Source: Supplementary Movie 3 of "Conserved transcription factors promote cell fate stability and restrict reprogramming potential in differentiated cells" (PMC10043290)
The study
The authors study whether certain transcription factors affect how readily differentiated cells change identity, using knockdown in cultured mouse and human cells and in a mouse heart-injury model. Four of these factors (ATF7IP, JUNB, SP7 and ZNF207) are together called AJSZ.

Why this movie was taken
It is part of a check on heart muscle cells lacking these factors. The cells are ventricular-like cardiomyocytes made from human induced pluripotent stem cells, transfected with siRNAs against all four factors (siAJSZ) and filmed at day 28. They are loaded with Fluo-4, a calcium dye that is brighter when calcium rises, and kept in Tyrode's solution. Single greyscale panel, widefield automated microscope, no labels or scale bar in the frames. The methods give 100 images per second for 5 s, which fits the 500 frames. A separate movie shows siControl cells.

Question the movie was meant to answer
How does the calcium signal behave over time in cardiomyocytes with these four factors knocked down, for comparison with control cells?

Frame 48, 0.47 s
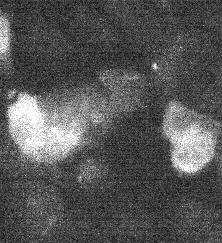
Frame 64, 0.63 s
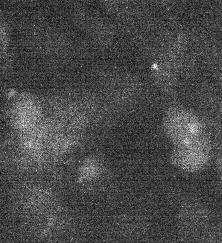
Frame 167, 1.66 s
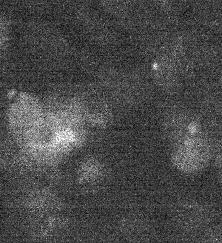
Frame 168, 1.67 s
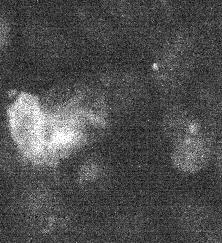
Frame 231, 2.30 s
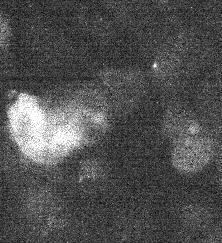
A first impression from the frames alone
Excitation leaves the group later on almost every beat, then partly recovers after the one long pause. Seen: the late cells follow the outer cell by about 30 to 45 ms on the first beat, about 45 ms on the fourth, 50 to 55 ms on the sixth and 69 to 79 ms on the seventh. After the only long interval (0.67 s) the delay falls to 58 to 67 ms. At 4.18 s the group is bright while edge cell and pair are at rest; at 4.28 s all are bright. Edge cell, bridge and pair keep their mutual timing, so the change lies where excitation leaves the group. Known: poorly coupled junctions conduct decrementally, with delay rising beat by beat and recovering after a pause (Wenckebach-type behaviour). Inference: the group may drive a larger load through a weak junction that recovers incompletely in 0.63 s. No dropped beat is seen, so a full Wenckebach cycle is not shown. Whether knockdown contributes cannot be told from one field.

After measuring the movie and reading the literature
Lagging heart cells keep their pacing neighbours bright
In one 5-second film of lab-grown human heart cells, a leading group hands its beat to other cells later and later (about 30 up to 70 thousandths of a second over seven beats), and on every beat that could be measured the leading group's calcium stays high longer when the others lag more, as expected, though not tested, if the two are weakly and mutually connected.

What could not be tested comes first: there is one knockdown field of eight beats, no voltage, no pacing and no drug, so cause and mechanism are inferred.

A leading group of cells at the left fires first on all eight beats. A cell at the left edge and a two-lobed pair on the right fire later. The lag to the edge cell is 30, 31, 40, 45, 48, 52, 70, then 58 ms, with errors below 1 ms. Timing inside the group stays fixed. The frames are genuine and the seventh beat shows it plainly. The one comparable movie, siControl, is almost synchronous, but it shows a differently shaped group, so the knockdown can be neither blamed nor cleared.

The check added something the first reader did not list. The group's calcium lasts longer when the other cells lag more: over the whole group 133 to 169 ms on seven beats, r=0.999, and 0.991 after removing the trend. Beat 8, left out of the fit, matched the value predicted from its lag (148 ms) better than that from elapsed time (158 ms). The late cells' own signals do not lengthen. Not everything agrees: in the inner part of the group the early decay shortens with lag, and some detrended tests without beat 7 are not significant. After the group fires, the late cells show a small rise before their own upstroke, absent from dark gaps nearby (5 of 5 beats measured).

These signs fit a weak, two-way electrical contact. Cell-pair studies describe the counterpart: delay, a notch in the leader when the follower fires, and joint repolarisation. Two mutually coupled pacemakers, or a shared slow run-down that started the drift, are not excluded.

The Wenckebach comparison goes beyond the film. No beat in eight is dropped. Lag does not follow the preceding interval or the recovery time: rests of 600 and 599 ms were followed by +8 and -12 ms. The long interval may be a result of the long lag, but that rests on one interval and disappears without it. The dim bridge rises after the edge cell on the last two beats, so the contact is probably elsewhere, perhaps out of frame.

The paper pools calcium durations and beat counts and plots single traces; nothing on timing between cells was found. Discontinuous conduction is well known. What remains is a clear single example in human iPSC-derived cells, and a caution that calcium duration in one cell may depend on its neighbours.

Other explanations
1. True Wenckebach-type conduction (15-20%, may overlap). For: rise in 6 of 6 steps, then a fall after the longest interval. Against: no drop, no recovery relation, uneven steps (+1, +8, +5, +3, +4, +18, -12 ms).
2. Two mutually coupled pacemaker networks slipping in phase (about 20%). For: slow drift. Against: shared beat-by-beat intervals, foot in late cells timed by the group. Not excluded, since neither was silenced or paced.
3. Run-down (light, cooling, dye) lengthening delay and group duration together (about 15% as full account; more likely as the origin of the drift). For: near-linear trend. Against: beat 8 falls back in both, as delay and not time predicts; late cells do not lengthen.
4. Mechanical coupling by stretch (about 5%). Group movement was not quantified; the foot lies in well separated cells.
5. Artefact (under 3%): duplicates, halo, saturation checked; the dilated mask makes movement out of an ROI unlikely to explain the duration link.
6. siAJSZ effect: cannot be told from 1 field per condition.

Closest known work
Nearest: PMC12740972 (opened), review of ventricular cell pairs: raised junctional resistance gives delay, a notch in the leader from the follower's upstroke, joint repolarisation, then block; leader calcium current and calcium transient increase during delay. Same: delay, dip and shoulder, leader decay tied to follower. Different: isolated pairs or cell-model pairs, electrical, resistance imposed. Left as new: a beat-by-beat calcium record of it in one spontaneously beating human iPSC field, 8 beats.
PMC4201087 (opened): delay and block at source-load mismatch; no spontaneous drift in the passages read.
PMC6162288 (opened): conduction time (1.2 ms baseline over 150 um) and its variability in lined-up hESC cardiomyocytes; no drift or leader prolongation in the passages read.
PMC4710702 (opened): regional calcium synchronisation in iPSC cardiomyocyte clusters against maturation; passages read give no delay-duration relation.
PMC8178324 and PMC10154624: openings only.

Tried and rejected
Delay against preceding interval or recovery time: no relation. Rate dependence of group duration: r=0.31, p=0.54. Elapsed time as sole cause of longer duration: predicts beat 8 about 10 ms too long for the whole group. Halo as source of the foot: dark gaps show none. Bridge as visible exit to the edge cell: rises later than it on beats 7-8. Half-height timing in nub and bridge on early beats: two-step signals, unreliable. Image registration for movement: failed on the spot beside the group (6-8 px jumps), so local movement was not measured; a distant spot stayed within 0.3 px. Long delay causes the pause: not significant without beat 7.

